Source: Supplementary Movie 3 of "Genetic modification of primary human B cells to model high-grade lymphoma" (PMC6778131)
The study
The authors set up a co-culture system for growing germinal center (GC) B cells, purified from human pediatric tonsil, outside the body, so that lymphoma genes can be introduced and tested in them. The feeder cells, YK6, are adherent follicular dendritic cell-like cells from human tonsil, immortalized with TERT, P53dd and CDK4. Engineered versions express membrane CD40 ligand (CD40lg), with or without secreted IL21.

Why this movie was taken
It is one of five time-lapse movies comparing culture conditions (GC B cells alone, YK6 alone, and GC B cells on each of three feeder types). Here GC B cells are cultured with YK6 feeders that carry neither CD40lg nor IL21. Single panel, greyscale, apparently transmitted light, with no fluorescent marker described. It runs from plating to 132 h after; 241 frames, so roughly 33 min apart if evenly spaced (interval not stated). No clock is printed. Scale bar 50 µm.

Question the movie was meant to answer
What happens to the number, appearance and behaviour of GC B cells over about five and a half days on unmodified YK6 feeders?

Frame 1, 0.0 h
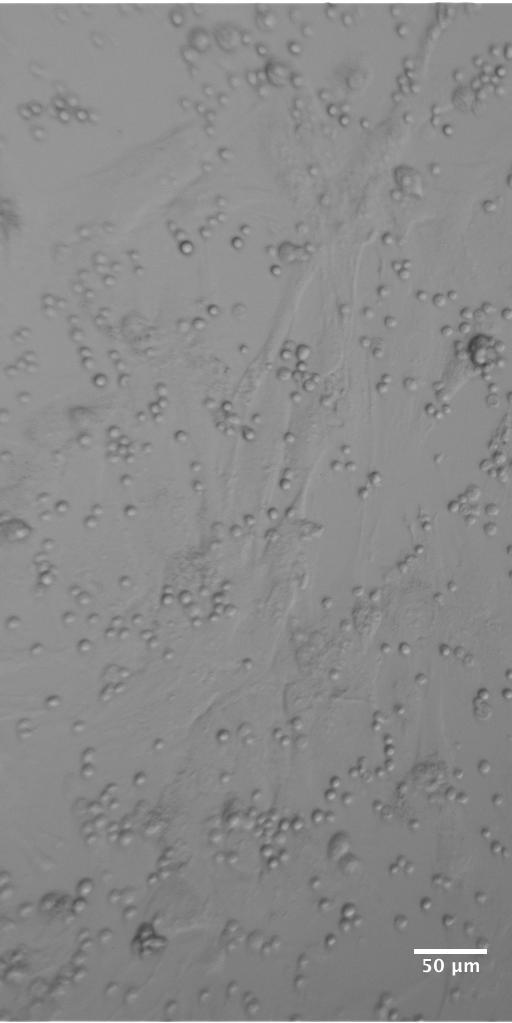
Two cell populations share this dish: GC B cells purified from tonsil, and beneath them the YK6 follicular dendritic cell-like stroma. In a germinal center, B cells are primed for apoptosis. They express little BCL2, and survive and divide only while they receive help, mainly CD40 ligand and IL21 from T follicular helper cells, plus adhesion, antigen and trophic factors from follicular dendritic cells. These feeders supply only the stromal part, so the culture tests how long contact and YK6's own secreted factors can sustain B cells without T-cell-type help.

At plating, the B cells are plentiful, several hundred in view, and mostly smooth, round and about 7–9 µm across, as expected of lymphocytes that have just settled and not yet polarized to crawl. They lie singly or in small loose groups, so no large B-cell aggregates have formed. The YK6 cells are already attached and spread so thin that only their long edges and granular patches, probably the cytoplasm around nuclei, give contrast. A few larger rounded bodies and dark clumps are probably poorly spread or dying feeders, some with B cells against them. Most B cells look intact, but shape alone cannot show that they are viable, and a single frame cannot show whether they are moving.

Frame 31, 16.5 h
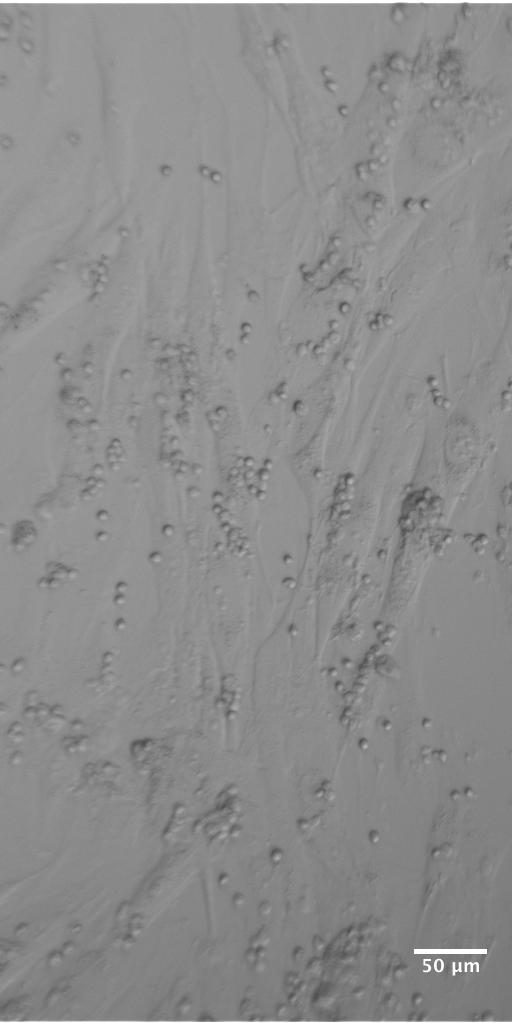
The YK6 stroma is reorganizing and the B cells are collecting on it. The feeders shift and realign into long, roughly parallel cells, while B cells that began scattered now sit in rows and clumps along the feeder bodies, leaving much of the ground between them sparse. Clumps of ten or more B cells had formed within about 3–6 h, then moved, loosened and regrouped as the feeders shifted, so contacts are dynamic. Follicular dendritic cells are known to hold B cells through ICAM1 and VCAM1, which bind LFA-1 and VLA-4, and to attract them with CXCL13. Tonsil-derived follicular dendritic cell-like cultures do express these molecules [PMC8342235], so they may act here, but motile feeders could also simply sweep up loosely attached cells.

Clustering is not expansion: only about two-thirds as many B cells can be told apart as at plating, with no clear change in their size. Early death for want of CD40 and IL21 signals is not needed to explain this. B cells cultured alone keep their numbers over the same hours, whereas B cells on feeders that supply both signals thin out at least as much. Packing into clumps, lodging against or under feeders, and drift out of view are likelier.

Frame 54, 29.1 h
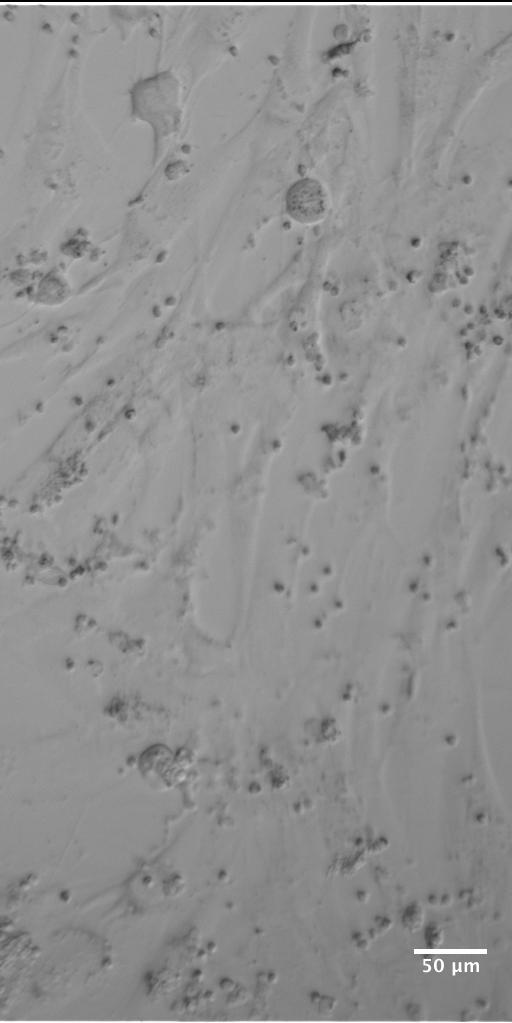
The B cells remain passengers on a restless stroma, with no sign of expansion. YK6 cells keep sliding and realigning, and the B-cell clumps along them elongate, break up and regroup within a couple of hours, so adhesion holds the B cells without building a stable, growing colony. At 29.1 h many B cells look smaller, darker and less crisply outlined, but the field and focus jump between 28.6 and 29.1 h, and the cells still looked crisp just before it. This change therefore cannot be read as shrinkage, condensation or sudden death.

The feeders round up one after another and mostly only briefly. A flat, granular feeder is a smooth sphere about 30 µm across at 20.9 h, a bent body with two arms at 21.5 h, and almost flat again by 22.0 h. That fits mitotic rounding with two daughters respreading, as expected of CDK4-immortalized cells, although chromosomes and separate daughters are not visible. Other feeders round for only a frame or two between 24 and 27.5 h. The granular sphere present at 29.1 h was still a tethered, half-rounded cell at 28.6 h, so it could be entering mitosis or retracting. Some of the large rounded bodies I called poorly spread or dying feeders may therefore have been mitotic.

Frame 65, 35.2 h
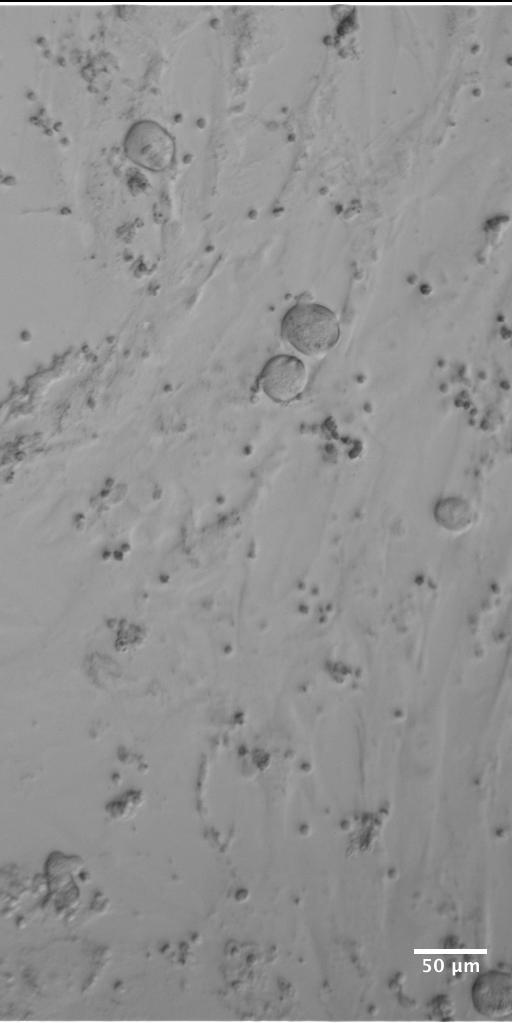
The feeders drive most of the visible change, rounding up one after another, while the B cells show no expansion. Near one sphere, already round at 29.7 h, a flat YK6 cell becomes visible at 31.9 h, pulls in its edges by 33 h and is a sphere about 38 µm across by 35.2 h. The touching pair therefore arose by retraction of a neighbour, not by division of one sphere. Mitotic cells also dismantle adhesions and stiffen their cortex, but mitosis usually takes about an hour, so a cell staying round for over 5 h suggests delayed mitosis, loss of adhesion or dying. Other feeders round and disappear within 1–2 h, which fits division better, though no daughters are resolved.

A loose group of six or seven B cells stays together, spreading into an open ring and then drawing in from about 40 to 20 µm across by 35.2 h. Movement this slow is unlike the vigorous crawling known in germinal centers, about 7.5 µm/min in a model based on imaging in mice [PMC5165234], and could come from the feeder beneath. The darker B cells I noted at 29.1 h were largely a focus effect, since the same cells switch between dark and bright from frame to frame at 33–35 h.

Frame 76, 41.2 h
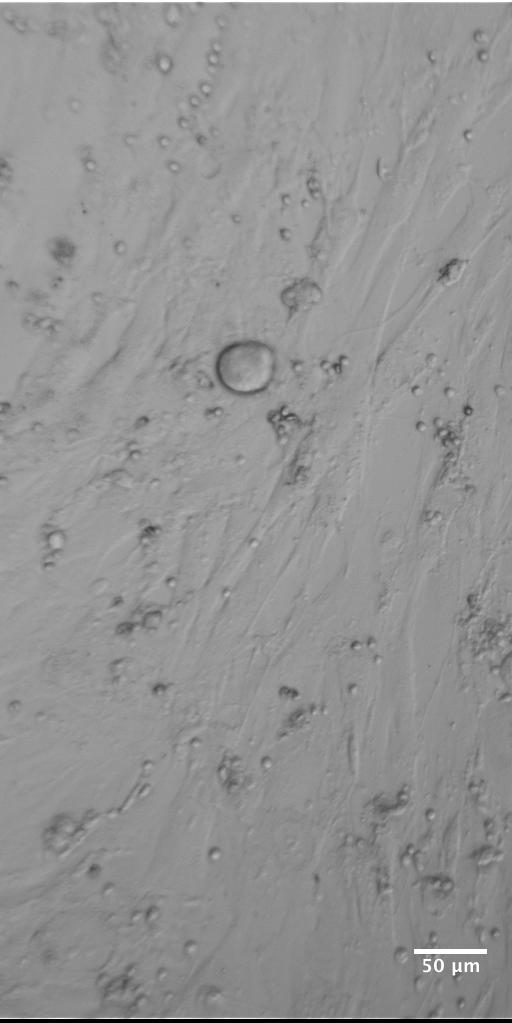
Two YK6 feeders go through what look like divisions side by side, while their largest neighbour stays round. The smaller sphere of the touching pair, round since 29.7 h, lengthens at 38.5 h and is a waisted, two-lobed body at 39.0 h. A third feeder, rounded by 37.4 h, elongates and is also pinched at 39.0 h. Half an hour later blebbing masses occupy both sites, and by 40.1 h little but flat, granular cytoplasm is left. Elongation, furrowing, blebbing and respreading fit cytokinesis in both cells. The first had been round for about 9 h, so its mitosis was probably delayed; the third took roughly 2 h. Chromosomes are invisible and separate daughters are lost among the flat cells, so blebbing death cannot be excluded.

The larger neighbour, about 38 µm, persists, briefly faceted at 40.1 h and smooth again at 41.2 h, so its cortex is still deformable. Beside it, a slender feeder process gives way to an irregular, granular, tailed body by 41.2 h, probably retraction or early death.

B cells remain small, round passengers in rows and clumps along the feeders, without expansion. They look brighter now mainly because focus and field changed between 39.0 and 39.6 h.

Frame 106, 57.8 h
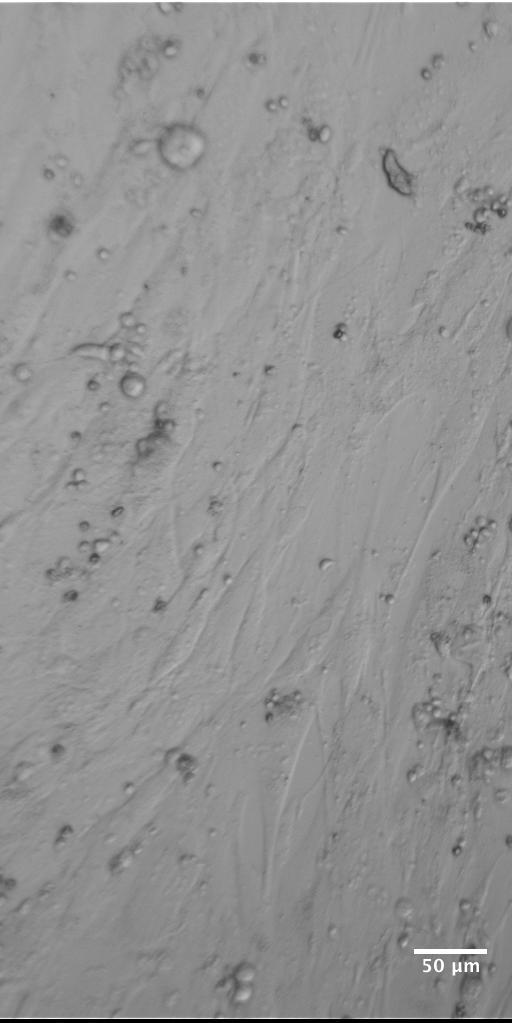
The B cells are holding on without multiplying, while the YK6 layer both divides and loses individual cells. One compact B-cell cluster stays in nearly the same part of the stroma from 44.0 to 57.8 h without obvious growth. Germinal-center B cells in vivo can divide in under 12 h, so this suggests adhesion without a mitogenic signal, or division balanced by death; other clumps keep loosening and regrouping.

A feeder that pulls in at 42.4 h is a sphere by 42.9 h, oval at 44.0 h, two touching round bodies at 44.6 h and flat again at 45.1 h. That is the timing and shape expected of mitosis. The 38 µm sphere behaves differently. It had been round for about 15 h when small bodies crowded its side at 49.0–49.5 h, and it then bursts into a cluster of blebs at 50.1 h. One part flattens into a granular patch by 52.2 h, while another stays a dark, shrunken clump. Late, failed or unequal mitotic exit, or partial death, would fit. A pale, faceted feeder beside it, already faintly outlined at 49.0 h, rounds up by 55.6 h and breaks into small bodies from 56.1 h. A smaller feeder, round from 44.0 to about 51 h, crumples by 52.2 h and stays shrivelled, consistent with death.

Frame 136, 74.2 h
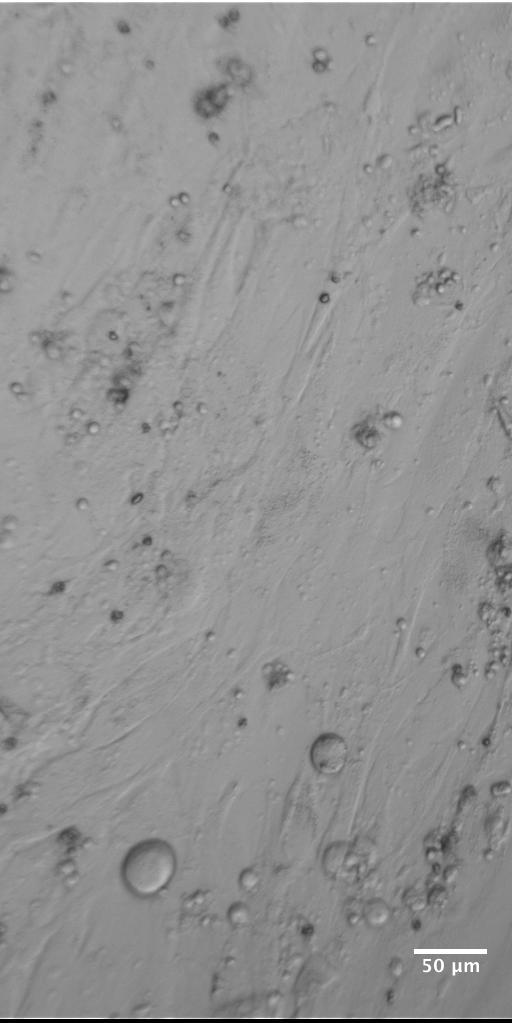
The B cells are still being held without expanding, while the YK6 layer keeps turning over beneath them. The compact cluster followed since 44.0 h has now lasted about 30 h without growing and looks slightly smaller, which supports adhesion without an effective proliferative signal. Another group, of about eight B cells, comes into view from about 65 h and keeps its number as it moves. Among the single cells, a dark oval body stays in almost the same place for the whole interval; it is probably a quiescent or dying B cell, not a crawling one.

Feeder fates diverge again. A pale feeder rounds by about 61.6 h, blebs at 63.2 h, is drawn into a star with taut arms at 63.8 h, then shrivels and is a lobed cluster from 68.8 h on, probably one dying feeder breaking up. Another domes up at 63.8 h, is a compact sphere at 64.9 h, a curved body at 66.0 h and flat by 67.1 h; this brief cycle fits mitosis, with no daughters resolved. A sphere about 20 µm across is round from 71.0 to 73.7 h and flattens by 74.2 h. One about 25 µm across persists from 68.2 h and one about 38 µm from 71.0 h, so the first has already outlasted ordinary mitosis.

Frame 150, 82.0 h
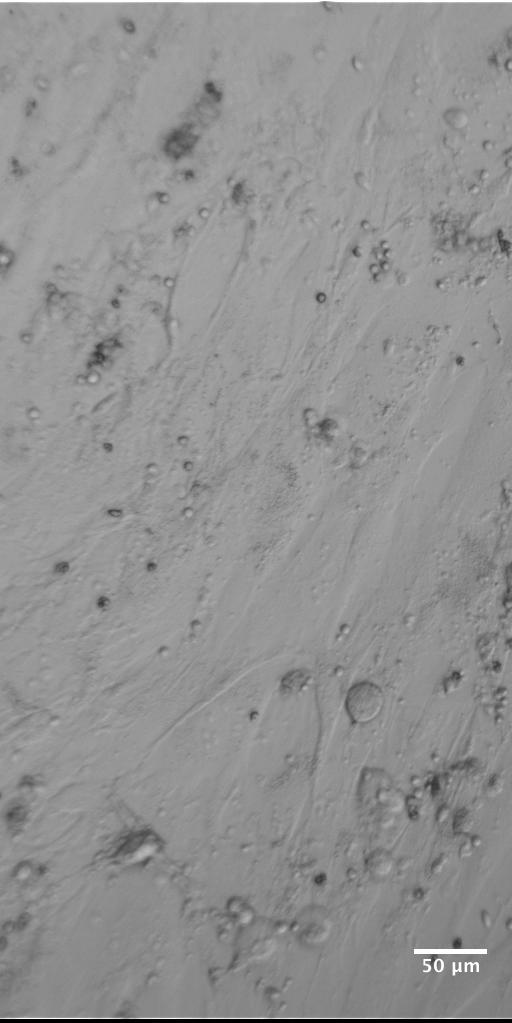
The B cells still show no expansion, and the clearest event is the failure of a feeder's rounded state. The smooth sphere about 38 µm across, present since 71.0 h, shrinks into a core ringed by blebs at 74.8 h and is a crumpled, granular body at 75.3 h. It is partly round again at 76.5–77.0 h but only about 25 µm across, then a fan-shaped body with stiff-looking fibres from about 78 h on. No daughters are resolved. Violent blebbing with loss of apparent volume suggests a failing cell or an abortive exit from mitosis, and the fibres are probably residual adhesions under tension; incomplete respreading is possible.

The other sphere, about 25 µm, has now been round for over 13 h, which argues against ordinary mitosis, yet its intact outline shows it has not fragmented. A pale, domed body nearby turns angular by 82.0 h, probably a damaged feeder deforming.

B-cell clumps loosen and shift with the stroma, while several dark single cells, including the oval one, roughly keep their arrangement, consistent with inactive or dying cells.

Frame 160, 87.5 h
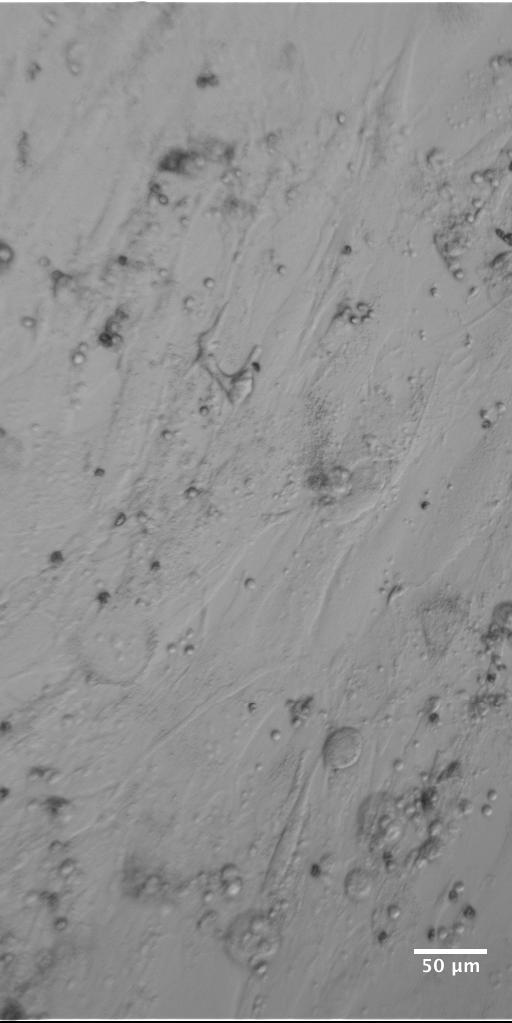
The YK6 layer still supplies the motion, and the B cells ride on it without expanding. Two small dark cells drift roughly 65 and 100 µm in broadly the same direction, past others, including the oval one, that barely move. At about 0.2–0.3 µm/min, far below the several µm/min of crawling germinal-center B cells in vivo, this fits transport by sliding feeders. A feeder stretched into a slender spindle slides past the persistent 25 µm sphere, now round for about 19 h, so probably arrested or failing.

Beside the central clump, a notched feeder sphere stands out only at 84.7 h. A single pale dome occupies the same place at 83.6 h and again from 85.2 h, so one cell probably contracted or blebbed for a moment and relaxed, rather than dividing. Another feeder pulls into a branched body by 85.8 h, probably anchored at residual adhesions. The fan-shaped body loses its fibres and flattens or breaks up after 84.7 h.

The angular body I called damaged at 82.0 h re-rounds within an hour, so that deformation was reversible; the B-cell-sized bodies overlapping it could be attached B cells or blebs.

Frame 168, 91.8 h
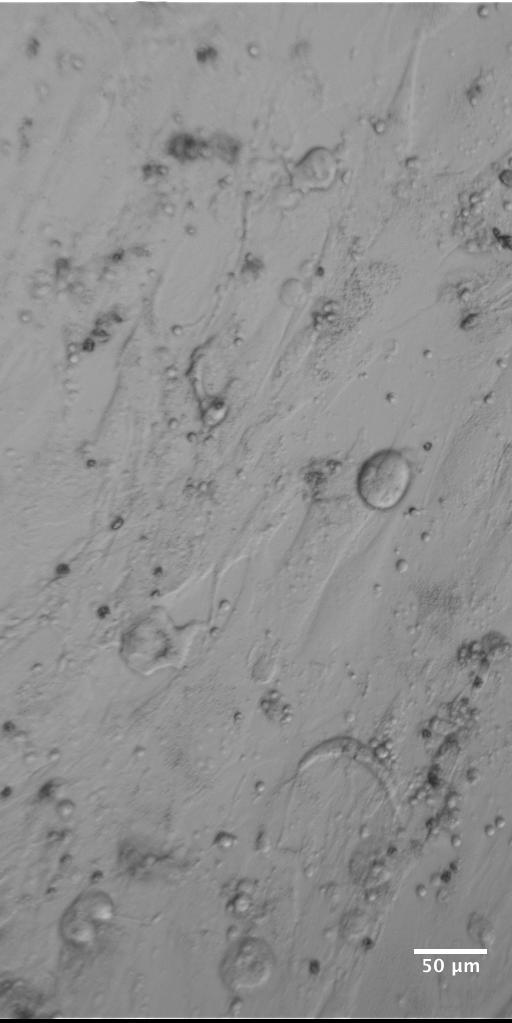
The YK6 layer goes through a burst of rounding and reshaping, while the B cells stay scattered or clumped along the feeders without expanding. The 25 µm sphere, round since 68.2 h, ends its roughly 21 h round phase without dividing. B-cell-sized bodies gather at its side by 89.1 h, it turns dark and crumpled at 89.7 h, lengthens into a short bar at 90.8 h and is a crescent about 65 µm across by 91.3 h, arching further by 91.8 h with the small bodies still attached. One cell has therefore spread again, so my "arrested or failing" was too pessimistic. Exit from a long arrest without division would fit, as would a detached cell regaining its hold.

Beside the central clump, a feeder swells or rounds into a sphere about 38 µm across between 88.0 and 89.1 h. It is still round after nearly 3 h, longer than ordinary mitosis usually takes. A smaller attached sphere, present from 88.0 h, is gone by 89.7 h, more like a bleb than a daughter.

A broad, flat feeder contracts by 90.2 h but keeps tethers, suggesting actomyosin pulling against residual adhesions. Another is bilobed from 91.3 h, either cleaving or blebbing.

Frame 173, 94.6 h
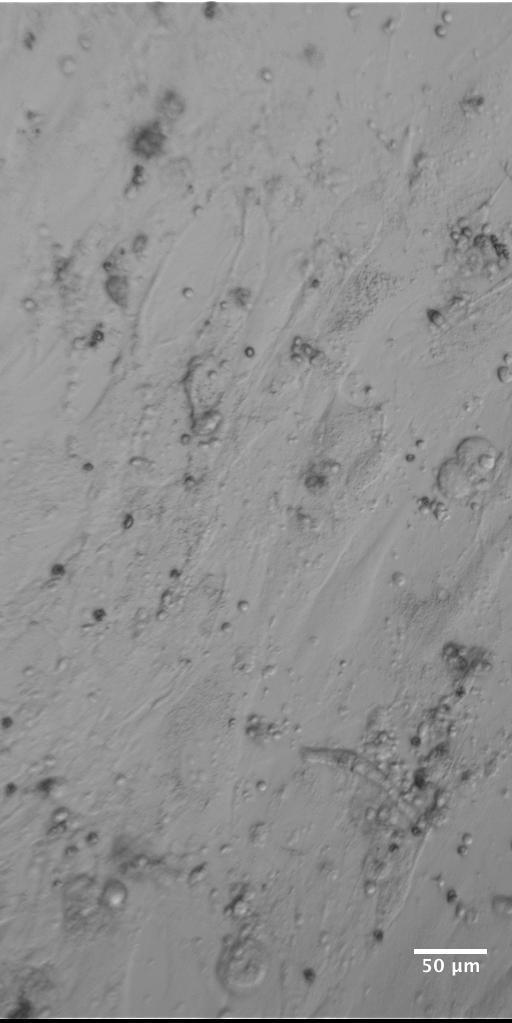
The YK6 layer gives its most fully resolved division-like sequence so far, while the B cells remain small, clumped or scattered passengers without expansion. The 38 µm sphere beside the central clump becomes oval at 92.4 h and tapered at 93.0 h, lengthens into a waisted body at 93.5 h, and is two touching spheres of about 30 and 20 µm at 94.0 h. By 94.6 h only flat, granular areas occupy the site. This repeats the furrowing seen at 39.0 h and fits late anaphase, constriction by an actomyosin ring and respreading daughters, so the long round phase I noted was probably delayed mitosis. The unequal lobes and absence of visible chromosomes leave a large bleb followed by collapse possible.

A neighbouring feeder contracts into a rough-edged ball by 92.4 h, is jagged and tethered at 93.0 h, crumples, then becomes smooth and lobed at 94.6 h: probably blebbing or swelling under stress, though division is possible. The broad feeder that had contracted on tethers breaks into granular material by 93.5 h, probably collapsing or respreading. The crescent, a respread feeder, straightens into a stiff band flanked by B cells, as if it were now anchored at both ends and under tension.

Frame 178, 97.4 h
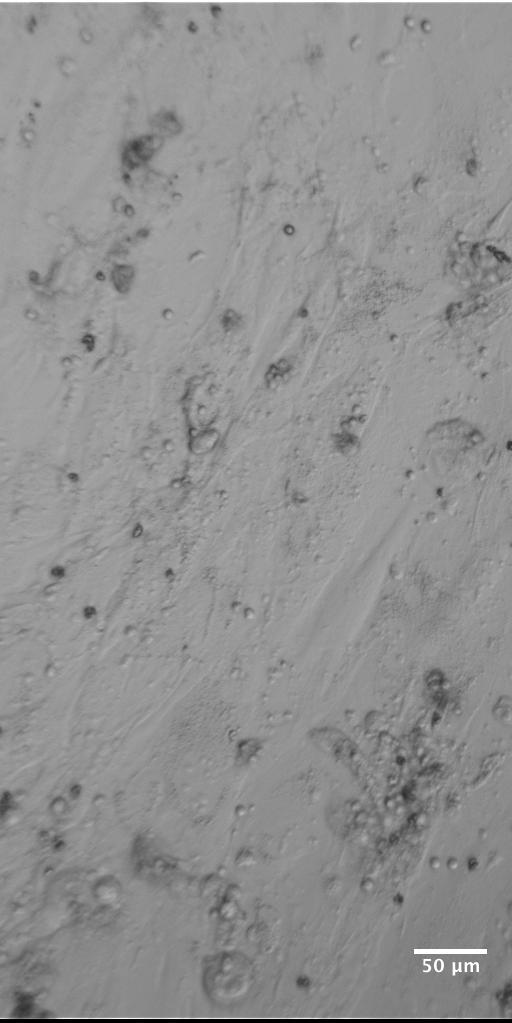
The YK6 layer is resolving stressed shapes, while the B cells still ride on it without expanding. The lobed feeder loses its separate lobes by 95.2 h and becomes one pale, flattening dome that keeps a faint outline at 97.4 h. No daughters separate, so blebs that were reabsorbed or collapsed are likelier than the division I left open; whether the cell is respreading or losing membrane integrity is unclear. The stiff feeder band broadens at its free tip and bends, and its far end is lost among the B cells by 96.8–97.4 h. Thickening at the tip while the length shrinks fits a feeder starting to retract, as the clump tightens beside it. A feeder sphere about 35 µm across lower in the layer stays intact.

One small dark-rimmed cell travels about 85 µm, mostly before 96.2 h at roughly 0.8 µm/min, while a nearby clump shifts the opposite way. It may be riding a different feeder, though slow crawling or medium flow is possible. Other dark cells barely move.

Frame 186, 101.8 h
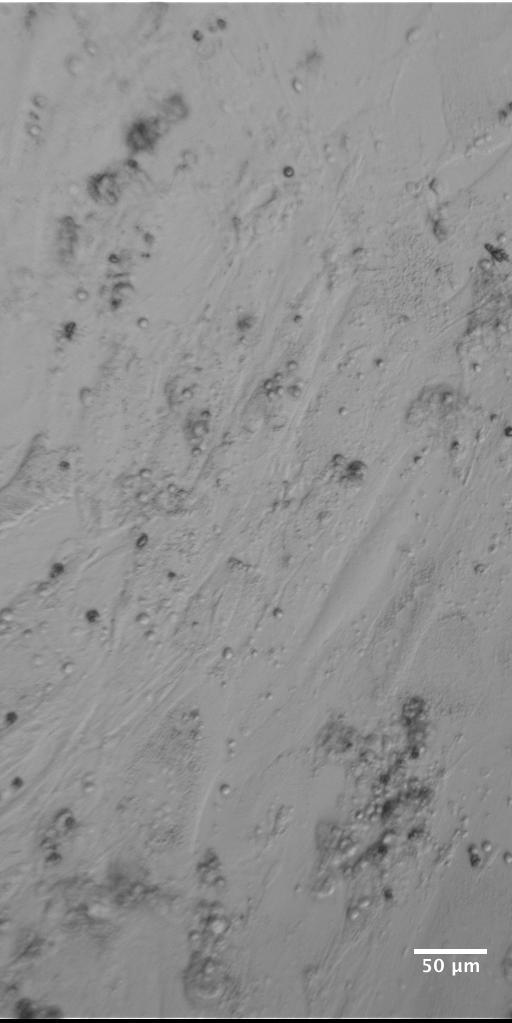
The clearest event is the failure of another YK6 feeder, while the B cells still show no expansion. The stiff band beside the central B-cell clump shortens by 97.9 h, pulls into a rounded body with a trailing tether by 99.0 h, and becomes a dome about 30 µm across at 99.5 h. Its outline frays by 100.1 h, leaving a ragged, granular body from 101.2 h. No daughters separate, so retraction, swelling and membrane failure fit better than mitosis. This feeder had spread again only hours earlier after a long round phase, so that recovery did not last.

Elsewhere, a smooth feeder body among B cells gives way to granular pieces by 99.0 h, and the 35 µm sphere lower in the layer loses its crisp rim, though focus may contribute.

The B-cell clump reshapes without obvious growth. One dark cell drifts about 30 µm by 99.0 h and then slows, while others barely move, as expected of passengers on sliding stroma.

